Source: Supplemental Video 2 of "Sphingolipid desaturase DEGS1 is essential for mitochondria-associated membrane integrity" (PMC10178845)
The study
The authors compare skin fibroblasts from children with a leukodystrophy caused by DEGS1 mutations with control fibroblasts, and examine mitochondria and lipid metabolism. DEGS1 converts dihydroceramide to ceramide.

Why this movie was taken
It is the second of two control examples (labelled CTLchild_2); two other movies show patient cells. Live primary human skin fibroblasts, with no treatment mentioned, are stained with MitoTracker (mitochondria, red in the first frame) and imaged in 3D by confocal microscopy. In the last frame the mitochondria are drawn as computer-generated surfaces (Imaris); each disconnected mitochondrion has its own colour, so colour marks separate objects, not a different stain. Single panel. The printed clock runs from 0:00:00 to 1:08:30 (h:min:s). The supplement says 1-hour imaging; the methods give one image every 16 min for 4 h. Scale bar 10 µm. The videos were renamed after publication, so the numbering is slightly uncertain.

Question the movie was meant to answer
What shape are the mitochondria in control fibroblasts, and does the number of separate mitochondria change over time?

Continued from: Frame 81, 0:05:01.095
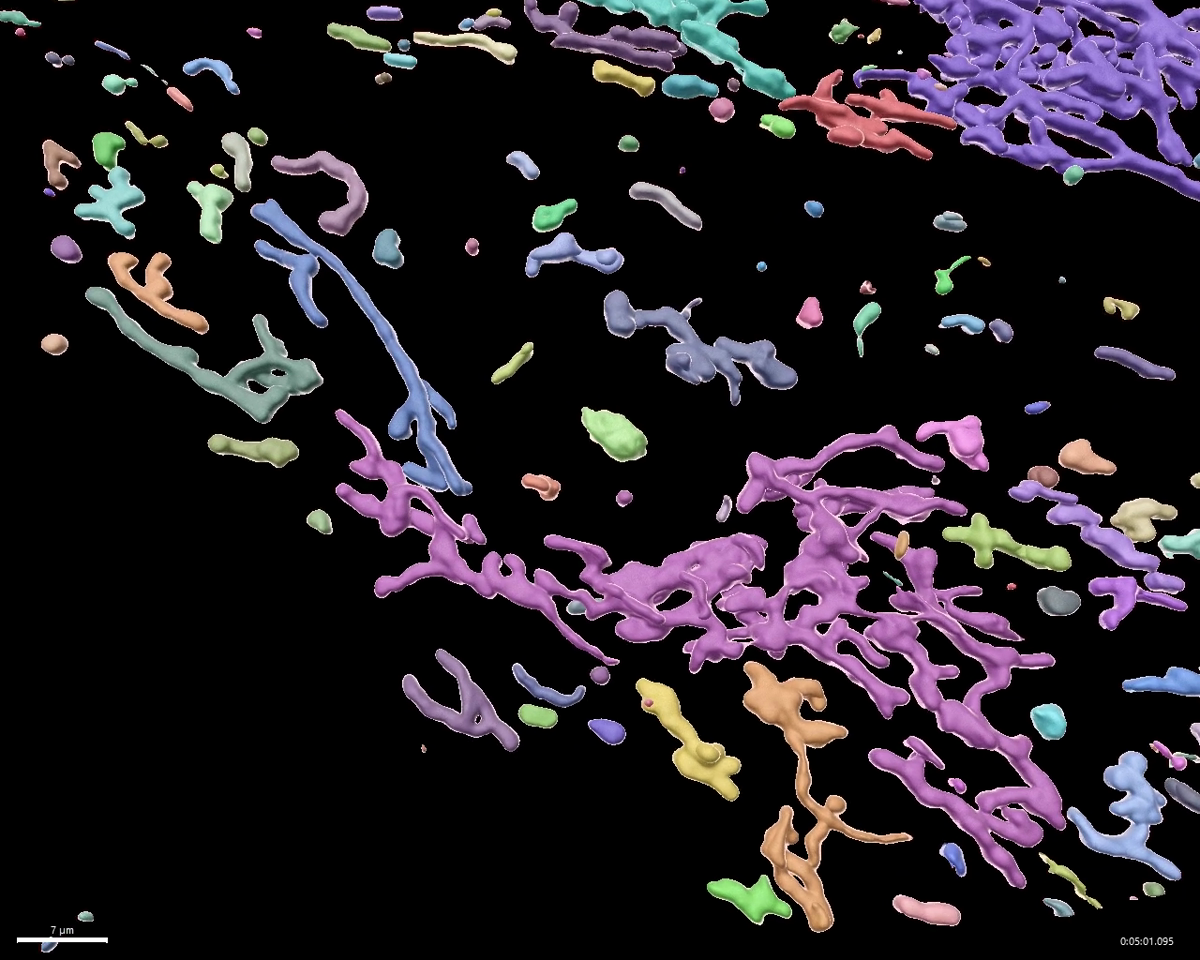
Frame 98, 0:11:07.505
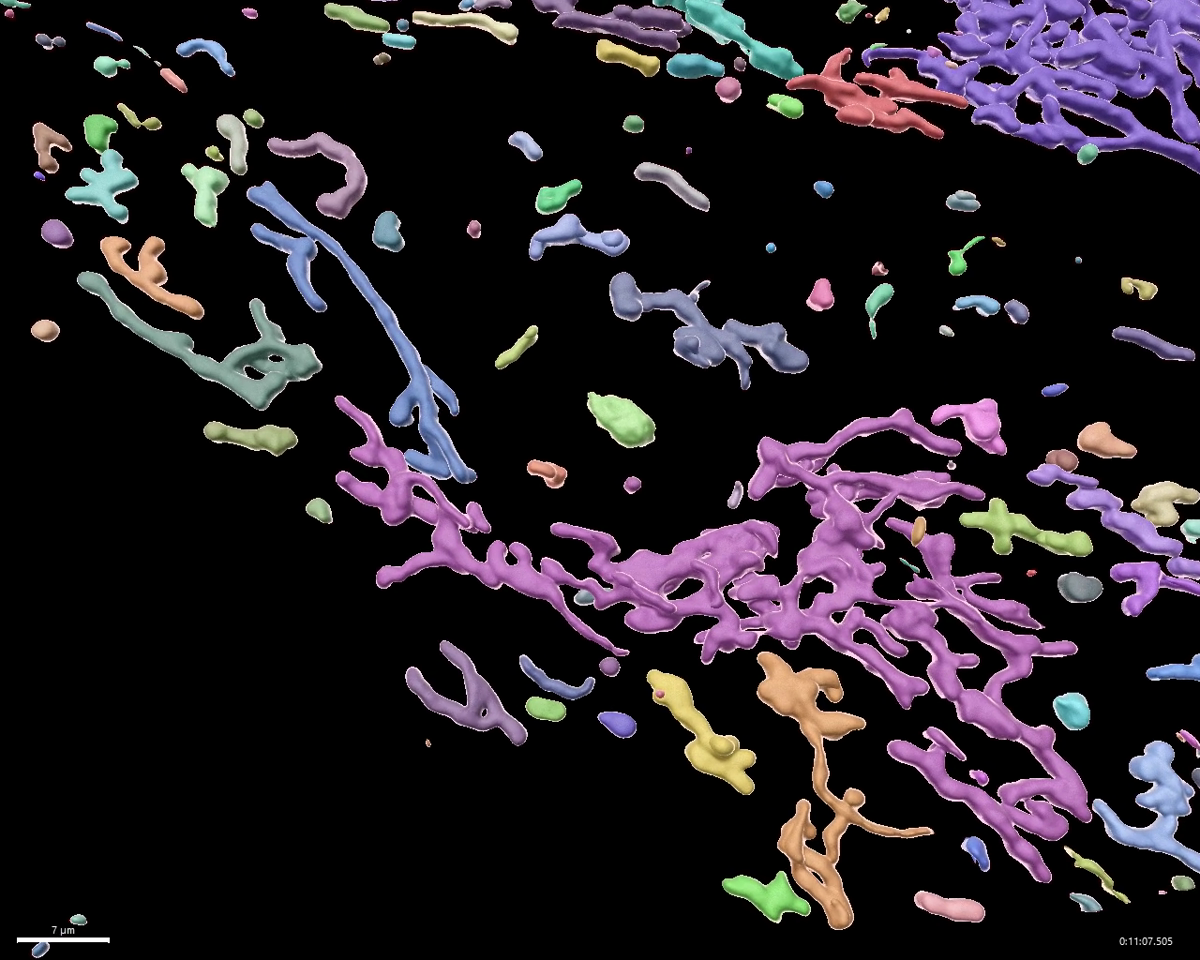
The mitochondria still show no fusion, fission or transport at 0:11:07. The dominant network in the lower fibroblast keeps every branch and loop, the thin neck in the branched mitochondrion beneath it persists, and the gap between the beaded mitochondrion and its neighbouring rod neither opens nor closes. Their shared drift is a continued change of view.

The small mitochondria strengthen the case that this is still the first stack. In other cultured cells, short rods and dots usually move more readily than large branched networks, which are held at many points along microtubules and the ER. Here even the roughly 1 µm dots hold their places relative to the network, as if nothing were jiggling or being carried. Truly arrested mitochondria could look the same, but a repeated stack is likelier because 11 minutes is less than the stated 16-minute interval. The unchanged count therefore still says nothing about the fusion-fission balance.

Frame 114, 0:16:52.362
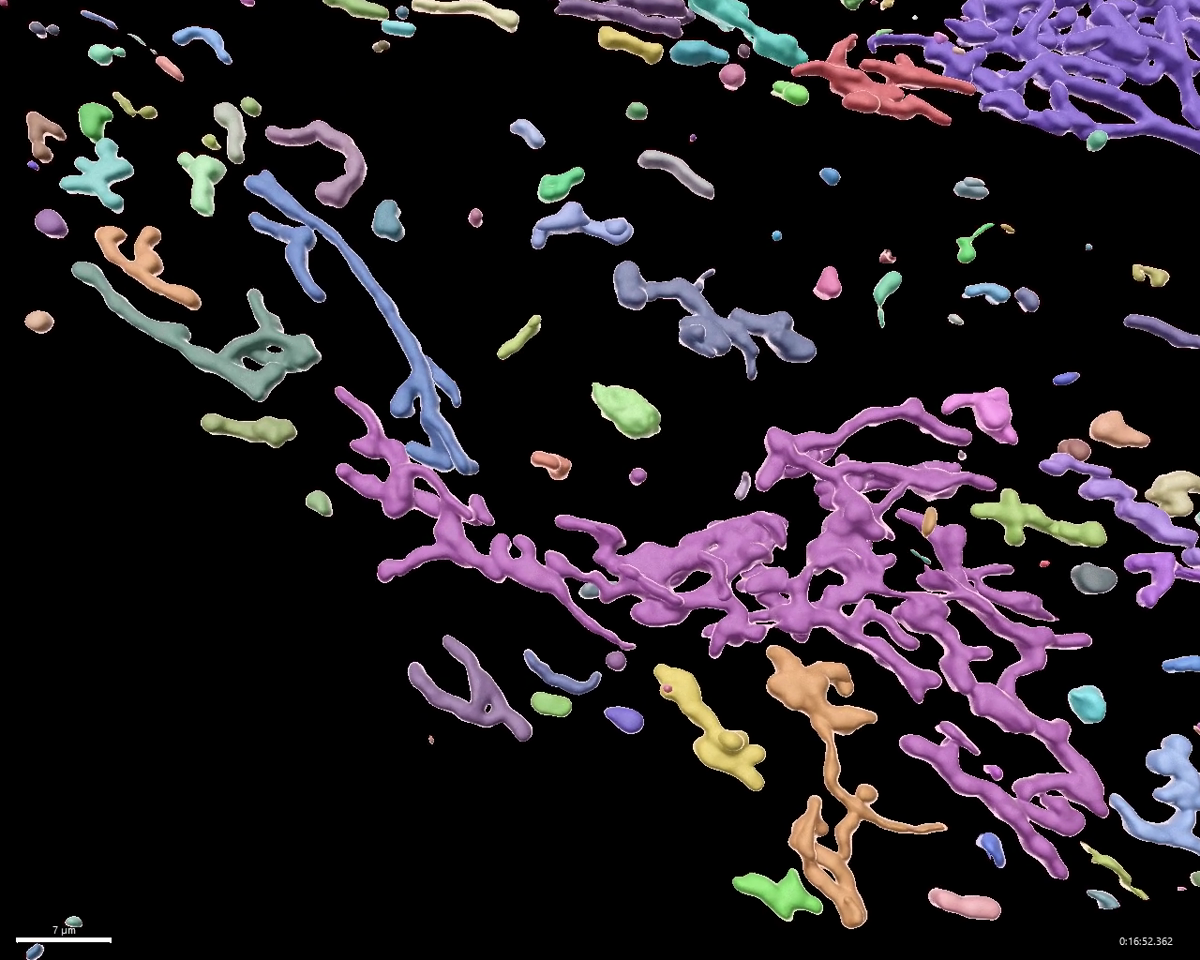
The mitochondria still show no fusion, fission or transport at 0:16:52. Every branch of the lower fibroblast's dominant network, the thin neck beneath it and even the smallest dots keep their shapes and relative positions, while the whole field spreads slightly as the view changes. Such stillness over nearly 17 minutes would be extraordinary for living fibroblast mitochondria, so the first stack is probably still being displayed.

My earlier argument needs adjusting, because the clock has now passed the stated 16-minute interval. The real spacing may be slightly longer: four equal intervals across 1:08:30 would each last about 17 minutes 8 seconds, putting a new stack just ahead. If the mitochondria then change all at once, that would confirm a repeated stack; if they stay identical, arrested cells or a display problem becomes likelier. Any such jump would sum many minutes of unseen movement, fusion and fission, so the unchanged count still says nothing about their balance.

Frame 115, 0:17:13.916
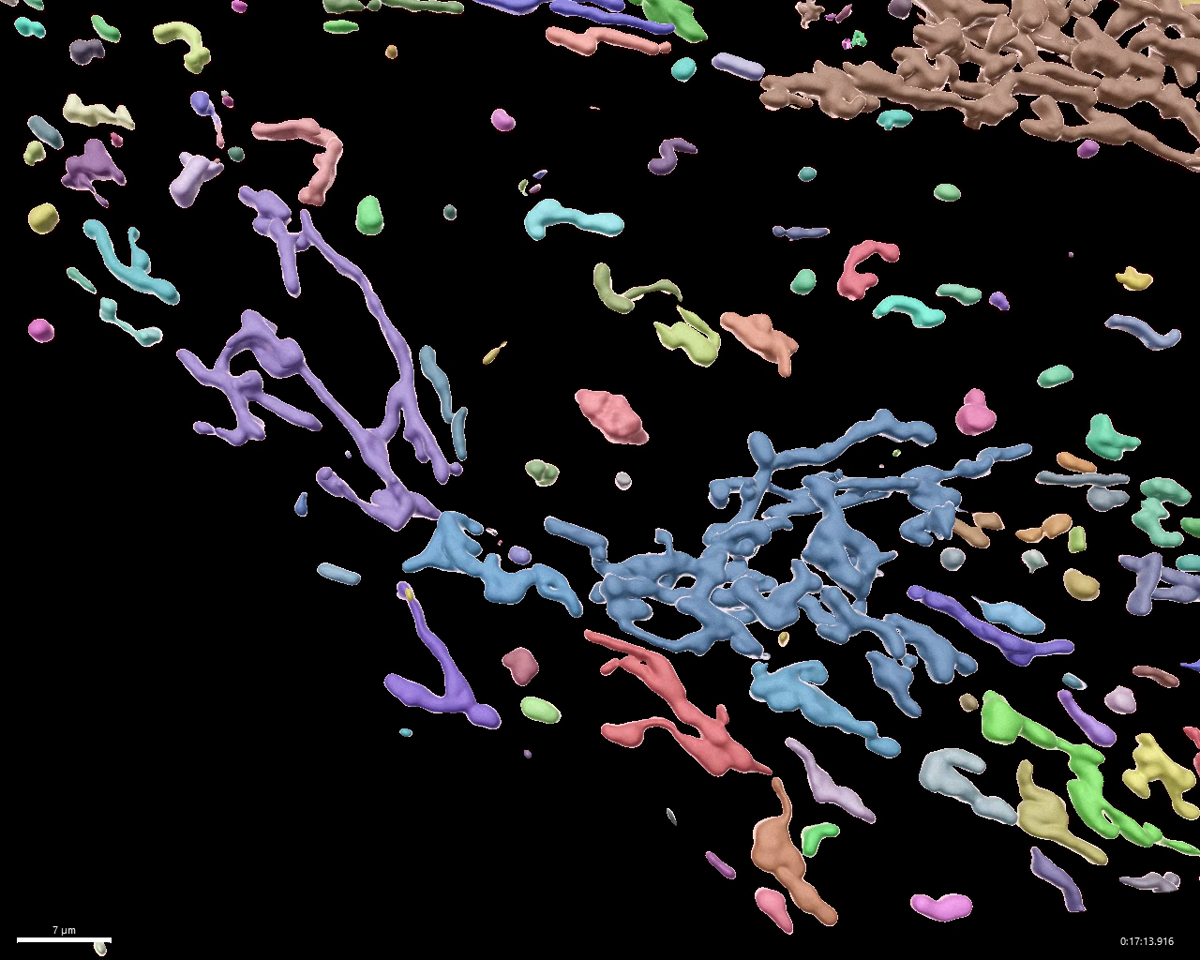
The mitochondria have remodelled substantially, with apparent fission and fusion together. All of them change at once within 22 seconds of clock time, which confirms that the first stack was being held; this jump sums roughly 17 minutes of unseen events. Colours were also reassigned, so identity rests on shape and position.

The lower fibroblast's dominant network has lost its long peripheral arm, where several separate mitochondria now lie, and its opposite end has separated too. Beneath it, the thin-necked mitochondrion is no longer one piece, as DRP1-driven division would produce, and the branched one between the cells is now about three. Meanwhile the long tubule has joined its looped neighbour and probably the network's detached tip, so matrix could now be shared among them.

Dimming near the surface threshold could mimic some breaks, but it would not explain the joins. The suspected nucleolus stays put while mitochondria rearrange, supporting that identification. Separate pieces seem more numerous around this network, but one jump cannot establish a trend.

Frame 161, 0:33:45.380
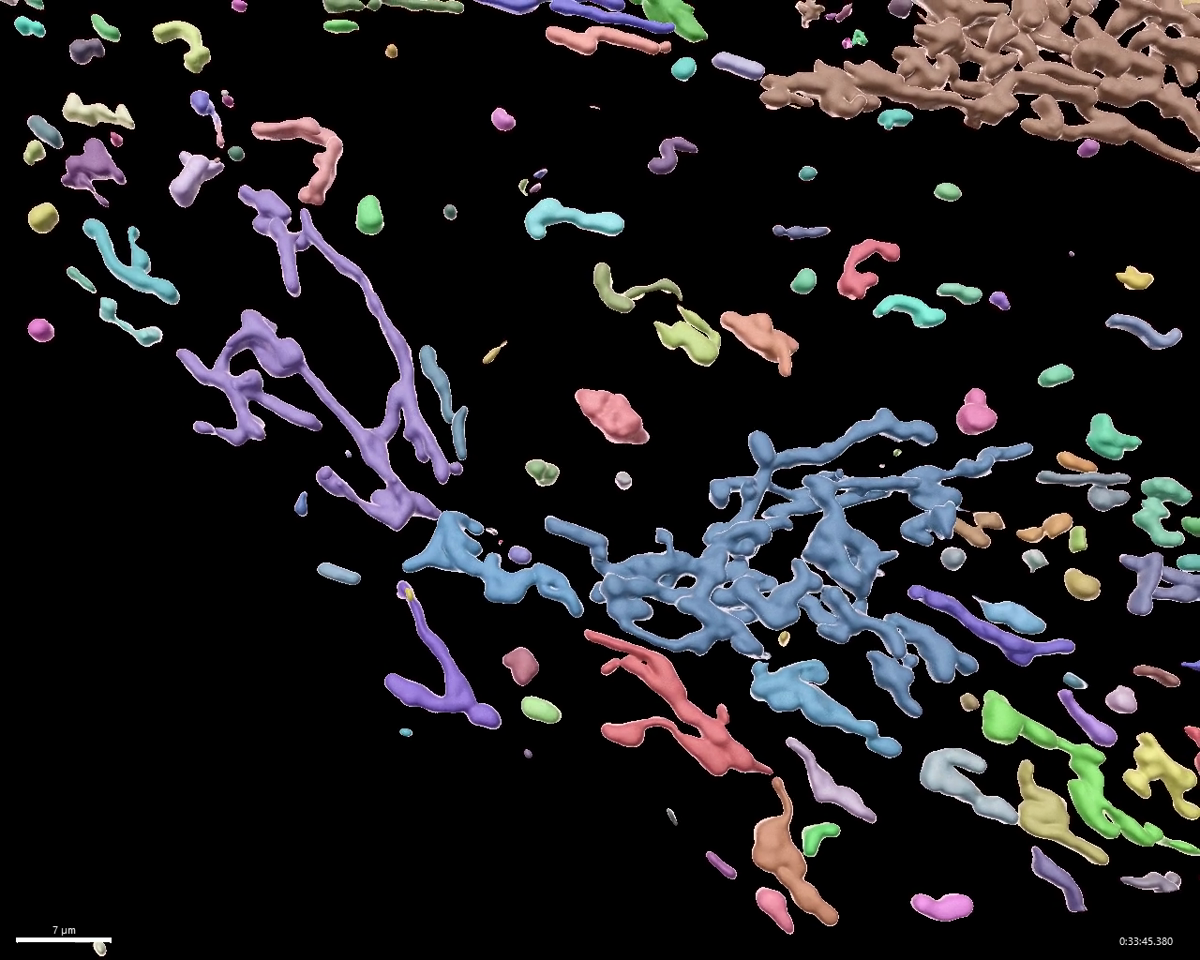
The mitochondria show no fusion, fission or transport up to 0:33:45: even the smallest dots hold their places and every branch is preserved, so this is probably the second stack, held between acquisitions. The count is unchanged for that reason, not because fusion and fission have balanced. At about 17 minutes per stack, the next is due near 0:34:15.

The held stack does show several mitochondria poised at contacts. In the lower fibroblast, the long looped network ends almost against a separate branched mitochondrion, and further along, a forked mitochondrion points its tip at the thin tail of a swollen one. Each pair could be daughters of a recent DRP1-driven division, or partners whose outer membranes mitofusins could tether. They could also merely abut, or remain linked by a tubule too dim for the surface threshold. The next stack can show whether they are joined or apart, but 17 unseen minutes could hide a brief fusion followed by division.

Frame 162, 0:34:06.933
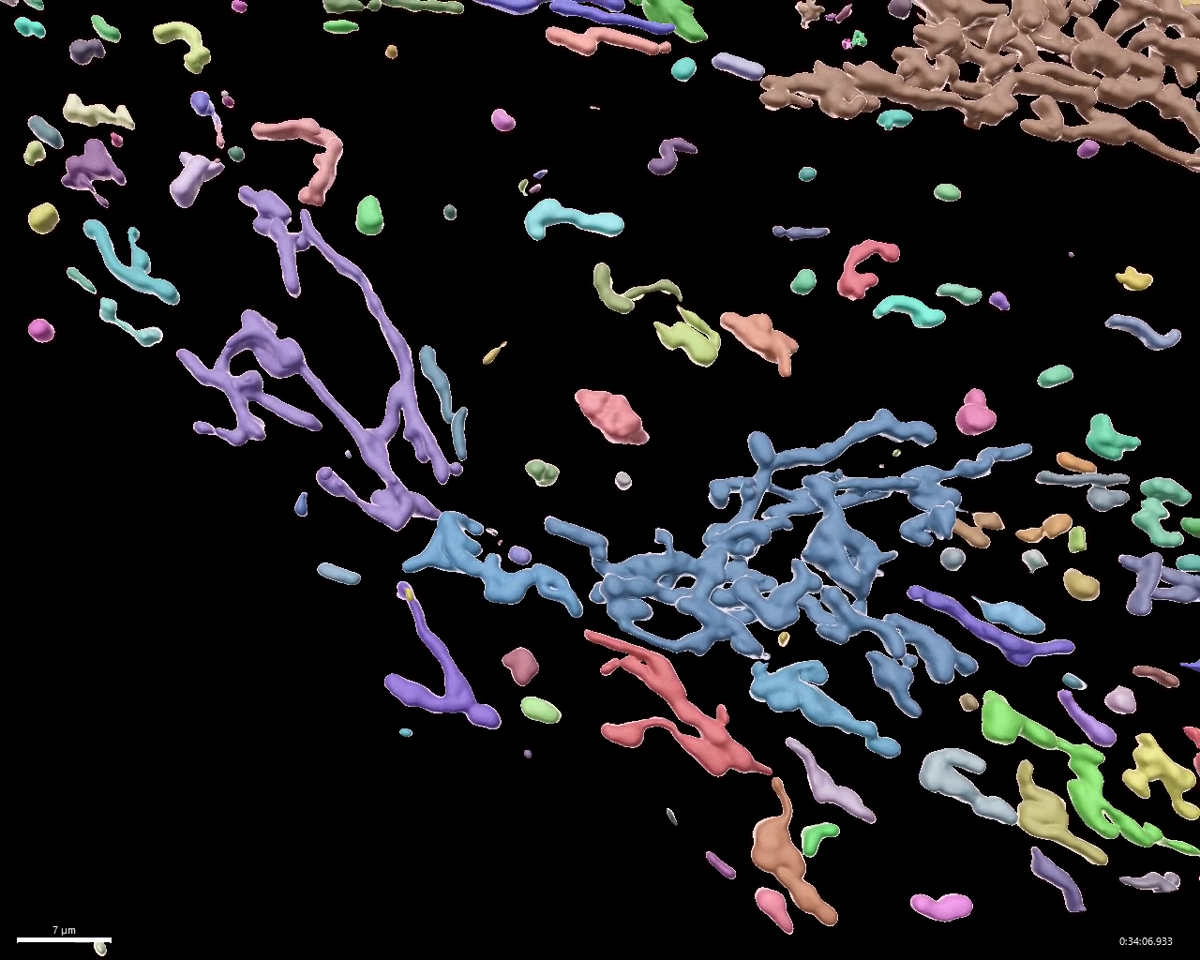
The mitochondria show no fusion, fission or transport in these 22 seconds. Both apposed pairs in the lower fibroblast, the looped network with its branched neighbour and the forked mitochondrion with the swollen one's thin tail, keep the same contacts, and even the smallest dots hold their places. A living population could change little in so short a time, but exact preservation of every outline fits the second stack still being held, with the clock about 8 seconds short of the expected update near 0:34:15.

This persistence therefore does not show that the contacts are stable tethers or that the pieces are failing to fuse, and the unchanged count still says nothing about the fusion-fission balance. The useful comparison is with the next stack: if separate pieces increase again around the lower network, net fragmentation becomes more plausible; if pieces rejoin, the first jump more likely reflected ordinary turnover or tubules flickering across the surface threshold.

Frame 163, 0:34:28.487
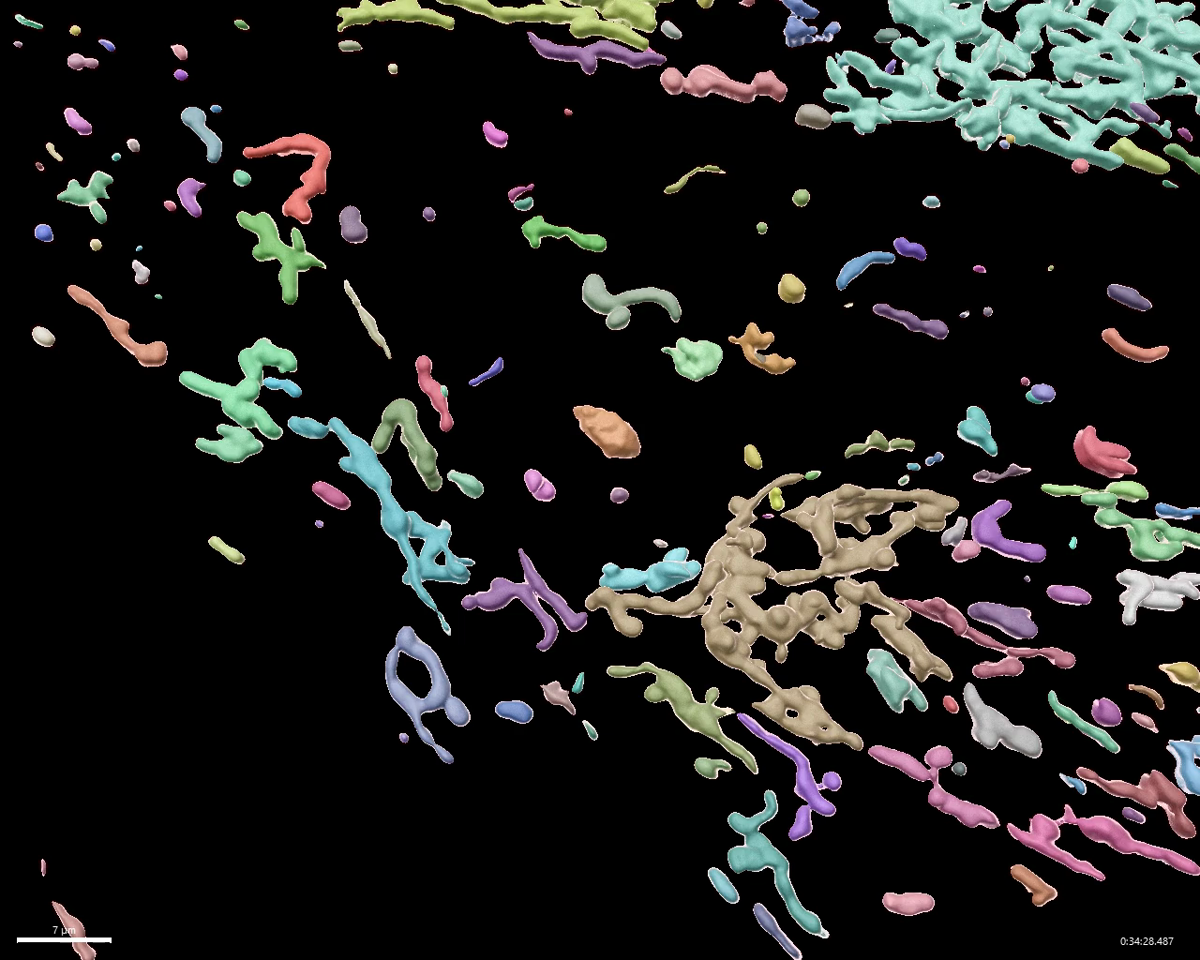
The lower fibroblast's mitochondria have divided further in places while joining in others. All of them change at once as the third stack arrives near the predicted 0:34:15, so the jump again sums about 17 unseen minutes.

The long looped network is now roughly five pieces strung along its former path, as repeated DRP1-driven division would leave it. Its lower trunk, however, now runs on into a small loop where the near half of its apposed branched neighbour lay, while another piece lies apart near the neighbour's far half. Fusion at that contact with division beyond it would do this, though drift and rearrangement could look alike. The forked mitochondrion and its swollen partner have not visibly fused. Meanwhile the dominant network has drawn in and lost its end facing the looped network, but has apparently gained the branched mitochondrion beneath it, now a perforated plate. The nearby V-shaped mitochondrion appears to have closed into a ring, probably by fusion with itself or a neighbour, which need not lower the count.

Separate pieces in this view rise from about 70 to 85, making local net fragmentation more plausible. Their total drawn area falls by about 16%, so dye bleaching below the surface threshold, or light stress, could also contribute. The upper fibroblast's large network remains extensively connected, arguing against uniform collapse.

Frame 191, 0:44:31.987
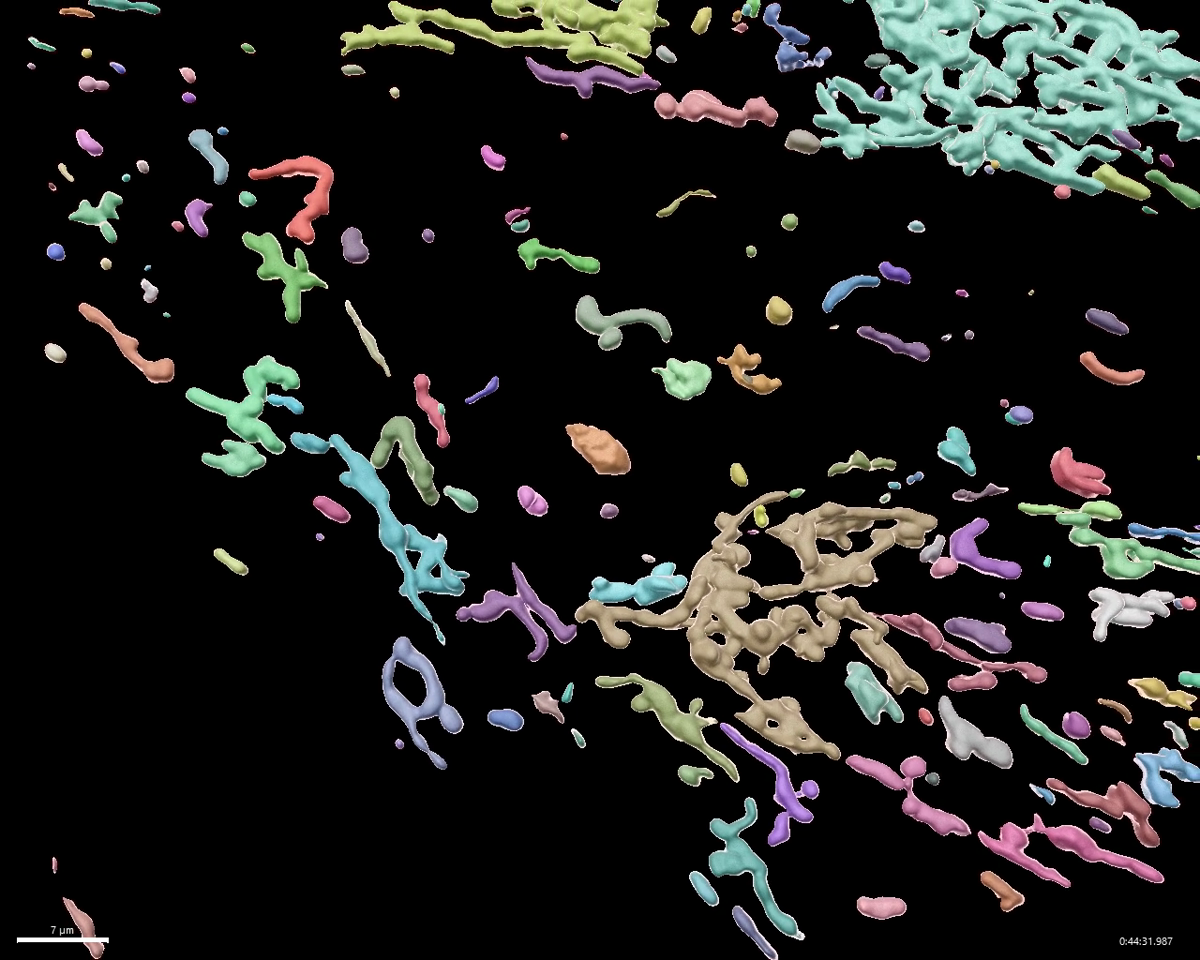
The mitochondria show no fusion, fission or transport over these ten minutes. Even the smallest dots hold their places, so the third stack is probably still being held, with the next due near 0:51:20. The few extra mitochondria at the margins come into view as it pulls back slightly; they are not products of division, and the unchanged count says nothing about fusion-fission balance.

The held stack does show order among the separate mitochondria. On the side of the lower fibroblast's network facing away from the former looped network, many rods fan outward with their long axes roughly parallel. That is probably the path of microtubules, which guide mitochondria in other fibroblasts. Pieces sharing tracks could meet again and fuse, so division need not isolate them permanently. One mitochondrion there carries a round bulb on a thin stalk, a possible site of small peripheral fission, though it could equally be a neighbour joined by the surface rendering.

